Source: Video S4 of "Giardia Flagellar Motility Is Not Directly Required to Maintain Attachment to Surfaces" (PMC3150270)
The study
The authors film living Giardia intestinalis trophozoites on glass and alter their flagella genetically, to test whether flagellar beating has a direct role in attachment, as a hydrodynamic suction model proposes.

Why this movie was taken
It compares three kinds of cell, captioned Movies A, B and C: wild type; a strain overexpressing dominant negative alpha2-annexin::GFP (D122A, D275A), aimed at the ventral flagella; and cells given a morpholino against PF16, a central pair protein of all flagella. They probably play one after another, but the frames seen carry no labels, so where each starts is unsure. Red is CellMask Orange, a plasma membrane dye, imaged by TIRFM: only membrane within about 100 nm of the glass lights up. The methods give 10 ms exposures every 30-60 ms, for under 2 s, at 35-37°C; many file frames are repeats. No clock or scale bar is visible; a trophozoite is about 15 µm long.

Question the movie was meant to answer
Which parts of the cell touch the glass in each kind of cell, and how do the ventral flagella move meanwhile?

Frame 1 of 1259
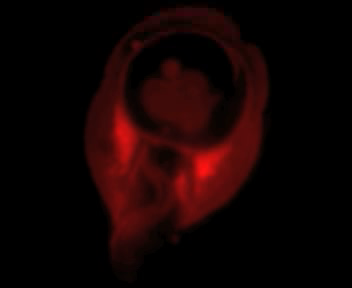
This is the underside of one Giardia trophozoite, a gut parasite that holds on with its ventral disc, a shallow microtubule-based dome rimmed by a flexible lateral crest. Of its eight flagella, the ventral pair emerges behind the disc and normally beats in the groove that runs toward the tail. In the hydrodynamic model, that beating draws fluid from under the disc and creates the suction. The experiment compares wild type with cells whose ventral flagella are altered or whose flagella all lose PF16, a central pair protein needed for normal beating, and asks whether the contacts with the glass survive.

This cell, probably the wild type if the movies run in order, appears firmly attached. Its membrane dye traces an essentially closed ring, as expected if the lateral crest seals all round the disc. Inside, the dome stays dark, held off the glass, while the central bare area dips close enough to glow faintly. The strongest contacts are two patches flanking the rear of the disc, the lateral shields, and the ventrolateral flange spreads more weakly around the body. Behind the disc, the groove is dark and crossed by faint curved strands, probably ventral flagella; a single frame cannot show whether they beat.

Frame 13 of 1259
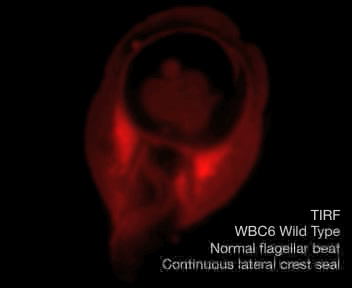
The cell is now identified as wild type, strain WBC6, which settles the earlier guess and makes this the reference for the two altered strains. Nothing in it visibly changes: the membrane along the lateral crest, the lateral shields, the bare area and the flange all keep the same contact pattern. The strands behind the disc also hold exactly the same curves. Since a beating flagellum should shift between exposures 30-60 ms apart, this is most likely one exposure held on screen while the caption fades in, so it says nothing about whether the flagella are still or how stable the grip is.

The authors' caption states a normal flagellar beat and a continuous lateral crest seal. The closed ring around the disc fits the seal, but the beat has not been seen yet. The test to come is whether that ring stays unbroken while the ventral flagella move beside it.

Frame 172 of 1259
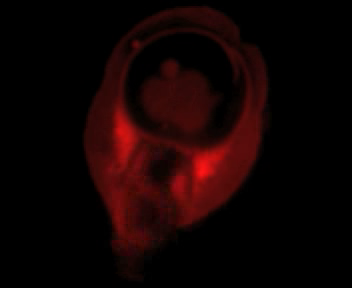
The ventral flagella of the wild-type cell have started to beat, and its grip on the glass has stayed put. Soon after the caption goes, the strands leave the positions they held under it. A broad arc then forms along one side of the groove and breaks up several times before this view, and the dark gaps beside it open and close in step. Each gap is therefore a passing phase of the beat. Since the dye lights only membrane within about 100 nm of the glass, the ventral flagella are probably sweeping in and out of that layer as they bend, with the tail or caudal flagella perhaps shifting too. The shape changes between almost any two pictures, so they are too far apart for the beat rate to be read.

The lateral crest still draws a closed ring, and the shields and bare area keep their places, so the motion behind the disc is not disturbing the seal. That fits a firm grip, but it cannot show whether the beat creates it; the altered strains test that.

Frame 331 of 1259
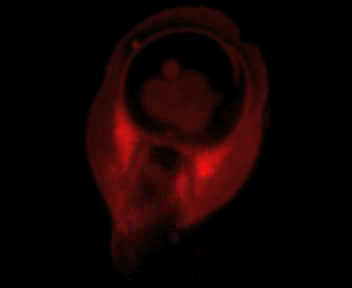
The wild-type cell is beating its ventral flagella vigorously and repeatedly while the disc holds on. A strand behind the disc bows into a broad arc along one side of the groove, loses it and bows again many times, and successive pictures often alternate between two postures. At moments the strand draws a clear S, with a dark gap inside each of two opposite bends, as expected of a sigmoidal beat driven by dynein along the axoneme. Over a few tens of frames each posture also creeps toward the disc. A camera that catches a fast beat at a slightly different phase each time would produce such a creep, so it does not show which way the bends really travel, and the beat rate cannot be read.

The contacts farther forward hardly respond. The lateral crest remains a closed ring, and the shields and bare area keep their shape and place. Beating and a stable seal thus coexist in this cell, but that does not show that one causes the other.

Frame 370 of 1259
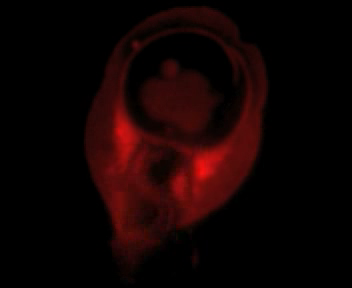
The wild-type cell keeps up the same beat to the end of this stretch. A strand curves around the dark gap just behind the disc, a broad arc appears farther back along one side of the groove, and the two shapes alternate several times. The arc is not held still between these appearances: it breaks up in the pictures between and returns. The order of shapes does not show a wave running from base to tip, because each picture falls at a new point in the beat and the bends can seem to creep either way.

A small contact beside one lateral shield tends to weaken slightly when the arc is present and to recover when it is lost. Perhaps a flagellum near its exit point, or the groove margin, is lifted and lowered with the stroke. The lateral crest stays a closed ring and both shields keep their place, so this local movement does not spread to the seal.

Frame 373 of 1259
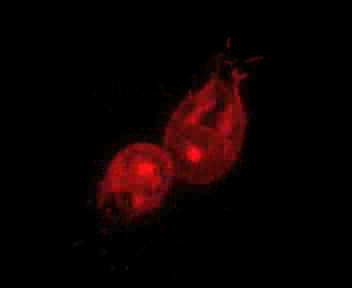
The wild-type recording has ended, and two different trophozoites now rest on the glass side by side, so nothing here is a change in the earlier cell. If the movies run in order, these carry the dominant negative alpha2-annexin::GFP, but no caption confirms it yet. The two cells point roughly opposite ways, front ends close together. The upper one extends thin flagella past its tail, probably caudal and posterolateral ones, with a dark groove running forward between two stronger contacts. One frame cannot show whether any flagellum beats.

Both cells hold membrane close to the glass. The lower cell shows an arc of contact along its front, fitting the flange or lateral crest, and each has a strong spot in the disc region, probably the bare area. That area was faint in the wild type, perhaps because these discs press closer or because intensity scaling differs. Coarse compression hides whether either crest forms a closed seal.

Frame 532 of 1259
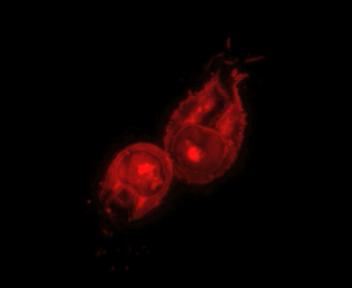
The two trophozoites are now confirmed as the dominant negative alpha2-annexin strain, and both keep a seal while their flagella move. With sharper detail, membrane along each lateral crest traces an essentially closed ring, resolving the seal that compression hid before and fitting the authors' caption. The strong spot lies inside each ring, as expected for the bare area; in the lower cell it spreads into an irregular patch.

The cells are one held exposure while the caption is up. Afterwards, a strand in the upper cell's groove changes path repeatedly near the tail, and in the lower cell a strand loops around a dark gap just behind its disc. These are probably ventral flagella still bending. The authors report reduced amplitude, but that cannot be judged here against wild type, because the cells are smaller in view and only stretches of flagellum near the glass light up. The crests and shields hardly shift. If the amplitude is reduced as reported, a full-amplitude beat is not needed to keep the seal.

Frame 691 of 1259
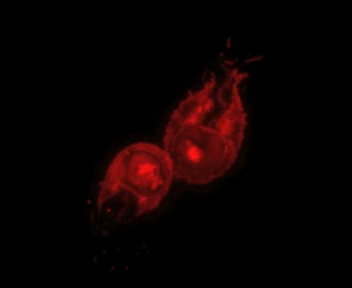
The disc of the lower annexin-mutant cell turns out not to be fully shielded from what happens behind it. Over most of this interval, membrane signal from the rear half of its dome falls by more than a third and signal beside the rear rim by about half, while the front rim loses less than a tenth. The rear membrane has probably risen some tens of nanometres. It fades gradually, over many flagellar shape changes, and is weakest when the body edges behind the disc stretch farthest along the glass. When these edges abruptly pull back, the rear of the disc partly regains its contact, then starts to fade again. Flexing of the rear body could pull on the disc, or the disc could change its own curvature. The rear crest dims but can still be traced as a line in its old place, so the seal seems to hold.

The ventral flagella of both cells keep bending: strands form loops of varying length in the lower groove and swing between several paths near the upper tail. The pictures are too far apart to show which way the bends travel, or whether amplitude is reduced. The upper cell's crest and bare area hold steady. The mutant flagella still beat, so these cells test altered beating, not its absence.

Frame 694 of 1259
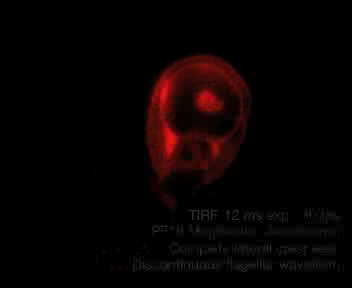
The annexin-mutant recording has ended. The trophozoite now on the glass is a new cell, and the half-faded caption appears to name the PF16 morpholino knockdown, so this starts the strongest test. PF16 supports the central pair, which helps coordinate dynein along the axoneme; in *Chlamydomonas*, losing it paralyses the flagella. A morpholino only blocks new translation, so leftover protein probably leaves some movement. The caption seems to report a complete crest seal with a discontinuous flagellar waveform, but one frame shows no motion.

The cell holds the familiar contacts: the lateral crest outlines the disc, the bare area presses strongly inside a dark dome, and the lateral shields sit behind it. One flank's crest and shield are much stronger than the other's, perhaps because the cell tilts or illumination is uneven. Compression blurs the weaker flank and the rear rim, so the closed seal is not yet confirmed, and no strand can be traced in the groove.

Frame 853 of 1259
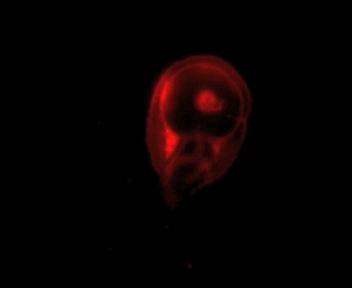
The PF16-knockdown cell, now confirmed by its caption, keeps its disc sealed while its flagella still move, so the knockdown has not paralysed them. With sharper detail, the lateral crest closes along the weaker flank and rear rim that compression hid before. A faint strand meets the crest on that flank, perhaps an anterior flagellum, without an obvious gap.

After the caption, a strand in the groove passes from a loop near the disc through an S into a hook beside the stronger shield. As the hook closes back into a loop, the tail membrane suddenly presses close to the glass, then leaves it. Leftover PF16 probably lets dynein keep bending the axonemes. The strand then takes up an arc and changes little for the last third of the interval, while flagellar segments beyond the tail still shift from picture to picture, so this is not one repeated exposure. Such a hesitation fits the discontinuous waveform the authors report, although a camera meeting a regular beat at the same phase each time could also freeze it.

The crest, shields and bare area hardly shift. If the beat is disrupted as reported, the seal does not need a normal waveform to persist, though residual beating remains.

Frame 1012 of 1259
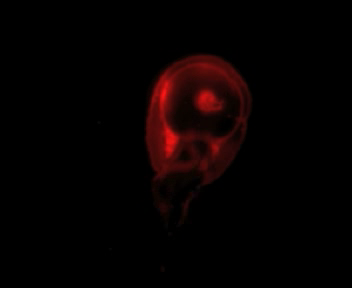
The PF16-knockdown cell breaks out of its hesitation and runs through about four quick cycles. The arc is kept a little longer, then the strand draws out into an S, curls into a hook beside the stronger shield, closes into a loop nearer the disc and flattens into a band, and the sequence begins again. At the same point in each quick cycle, as the hook closes into the loop, the tail membrane presses strongly on the glass and leaves again. The last pass is slower, and at that point of it the tail makes no strong contact, so pace and tail movement change together. Perhaps the faster beat drags the tail down, or tail flexion accompanies it.

The curves seem to march from the tail toward the disc, as in the wild type. Widely spaced pictures of a fast beat can reverse its apparent direction, so this need not be real. An even beat sampled evenly would march at an even pace, however, so the change from near standstill to quick cycles suggests irregular timing. That is what weakened central-pair control could produce, and it fits the reported discontinuous waveform. The lateral crest stays closed and the shields and bare area hold, so this disturbance stops behind the disc.

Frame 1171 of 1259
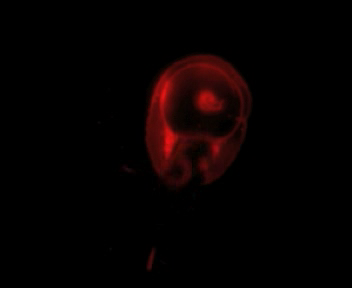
The beat of the PF16-knockdown cell slows again and then recovers. After one moderate pass to a hook beside the stronger shield, the strand takes far longer to reach the next hook, lingering between the band and S shapes. It then runs two quick cycles and reaches the hook again. Quick cycles in this cell last about 24 to 30 movie frames and the slow one nearly 80, so the uneven pace seen earlier recurs. Residual PF16 probably still supports repeated bending, but with unsteady timing, which fits the reported discontinuous waveform. The pictures do not settle which way the bends travel.

The tail follows the same rule as before. It presses strongly on the glass once in each of the two quick cycles, as the hook closes into a loop, and makes only weak contact during the slow ones. Detached segments light up behind and beside it, probably where other flagella dip into the TIRF layer. Ahead of this, the crest stays closed and the shields and bare area hold, so attachment again tolerates vigorous movement behind the disc.

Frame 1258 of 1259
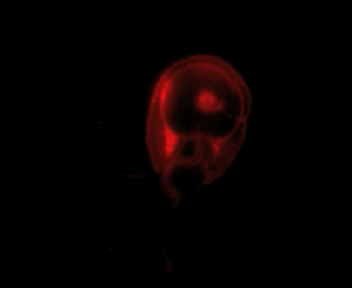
The PF16-knockdown cell is still bending its ventral flagella as the recording ends, and its disc is still sealed. The hook beside the stronger shield closes quickly into a loop, again with a strong tail contact, and the strand passes through a band and an S to a new hook. There it stops, keeping nearly the same shape through about a dozen successive pictures, before the loop slowly forms just behind the disc and an arc trails past the rear of the body. The tail makes no comparably strong contact this time. The S suggests opposite bends on one axoneme, though overlapping flagella could look similar. A second long hesitation, at a different posture from the first, strengthens the case for the irregular beat the authors report, although sampling at a matching phase could still exaggerate it.

The lateral crest stays closed and the shields and bare area hold. Across all three kinds of cell a closed crest persists beside moving flagella, although the rear of one annexin-mutant disc faded and partly recovered. If the beats are as abnormal as reported, this argues against a normal beat being needed to maintain the seal. It does not exclude a role for residual beating or for flagella in first attachment, and membrane proximity over a few seconds does not measure grip strength.

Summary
A Giardia trophozoite holds the glass through its ventral disc, a microtubule dome rimmed by the lateral crest. The lateral shields, bare area and flange make further contacts, while the ventral flagella bend in the groove behind the disc. The clips play in sequence: wild type (frames 1 to about 370), two dominant negative annexin cells (about 373 to 691) and one PF16-knockdown cell (about 694 to 1258). Each opens with a held exposure under its caption, then runs. The PF16 clip has at least 168 different pictures, which at its captioned 30 per second would last over 5 s, longer than the stated 2 s, so real times are uncertain.

In all four cells the flagella keep changing shape. The pictures are too far apart to give a beat rate or direction: in wild type and knockdown the bends seem to creep toward the disc, which a strobed beat can produce. The knockdown alternates between near standstill (about 808 to 870, 1204 to 1234) and quick cycles of about 24 frames. Its tail meets the glass strongly at the same point of each quick cycle. The crest stays closed throughout, and in three cells the disc hardly responds. In the lower annexin cell the rear of the dome loses over a third of its signal by frame 658 and then partly regains it. The attached disc is thus largely, but not wholly, isolated from movement behind it. Attachment was already established in every clip.

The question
The movie answers most of it. An essentially closed lateral crest, paired lateral shields, the bare area and the flange lie near the glass in wild type (frames 1, 331), annexin-mutant cells (532) and the PF16-knockdown cell (853, 1258). Ventral flagella visibly move in each. The knockdown's uneven pace supports its captioned discontinuous waveform, though sampling may exaggerate it; the annexin strain's reduced amplitude is not verified here. If the captions hold, a normal beat is not needed to maintain the seal, contrary to a strict hydrodynamic model. Later work describes beating as needed to start attachment but not to maintain it [PMC8986099], although the second point is disputed [PMC9089883]. Residual beating, initial attachment and grip strength remain untested, and only one or two cells represent each kind. Alpha2-annexin also localises to the disc [PMC3243723], so that mutant may not alter flagella alone.

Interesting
First, the rear of the lower annexin disc fades gradually (about 550 to 658) and partly recovers as the body edges behind it pull back, while its front rim barely changes. I am confident of the signal change, but not of its cause: the rear body may pull on the disc, or the disc may change curvature. Since the rear rim can still be traced, a disc may flex without losing its seal. Multi-angle TIRF of many cells, with a disc marker, would test this.

Second, in the knockdown, strong tail contact comes with each quick cycle (898, 919, 946, 979, 1126, 1144, 1180) and is absent at the same point of slow passes (1003, 1045, 1240). Beat timing and tail flexion may be linked. High-speed imaging of wild type and knockdown would show whether the link is normal and which way bends travel.

Third, the bare area is broad and faint in this wild-type cell (1) but compact and strong in the altered cells (532, 853). This is probably not a mutant trait: a wild-type cell in the paper's attachment movie also shows a compact, strong spot once its bare area touches down, the last stage of attachment [PMC9089883]. The difference may instead reflect how far each disc has pressed down, or dye and display scaling. Similarly, the upper annexin cell's scalloped flange need not come from the transgene, since a PF16-morpholino cell in another movie of the paper has a fringe of short projections.

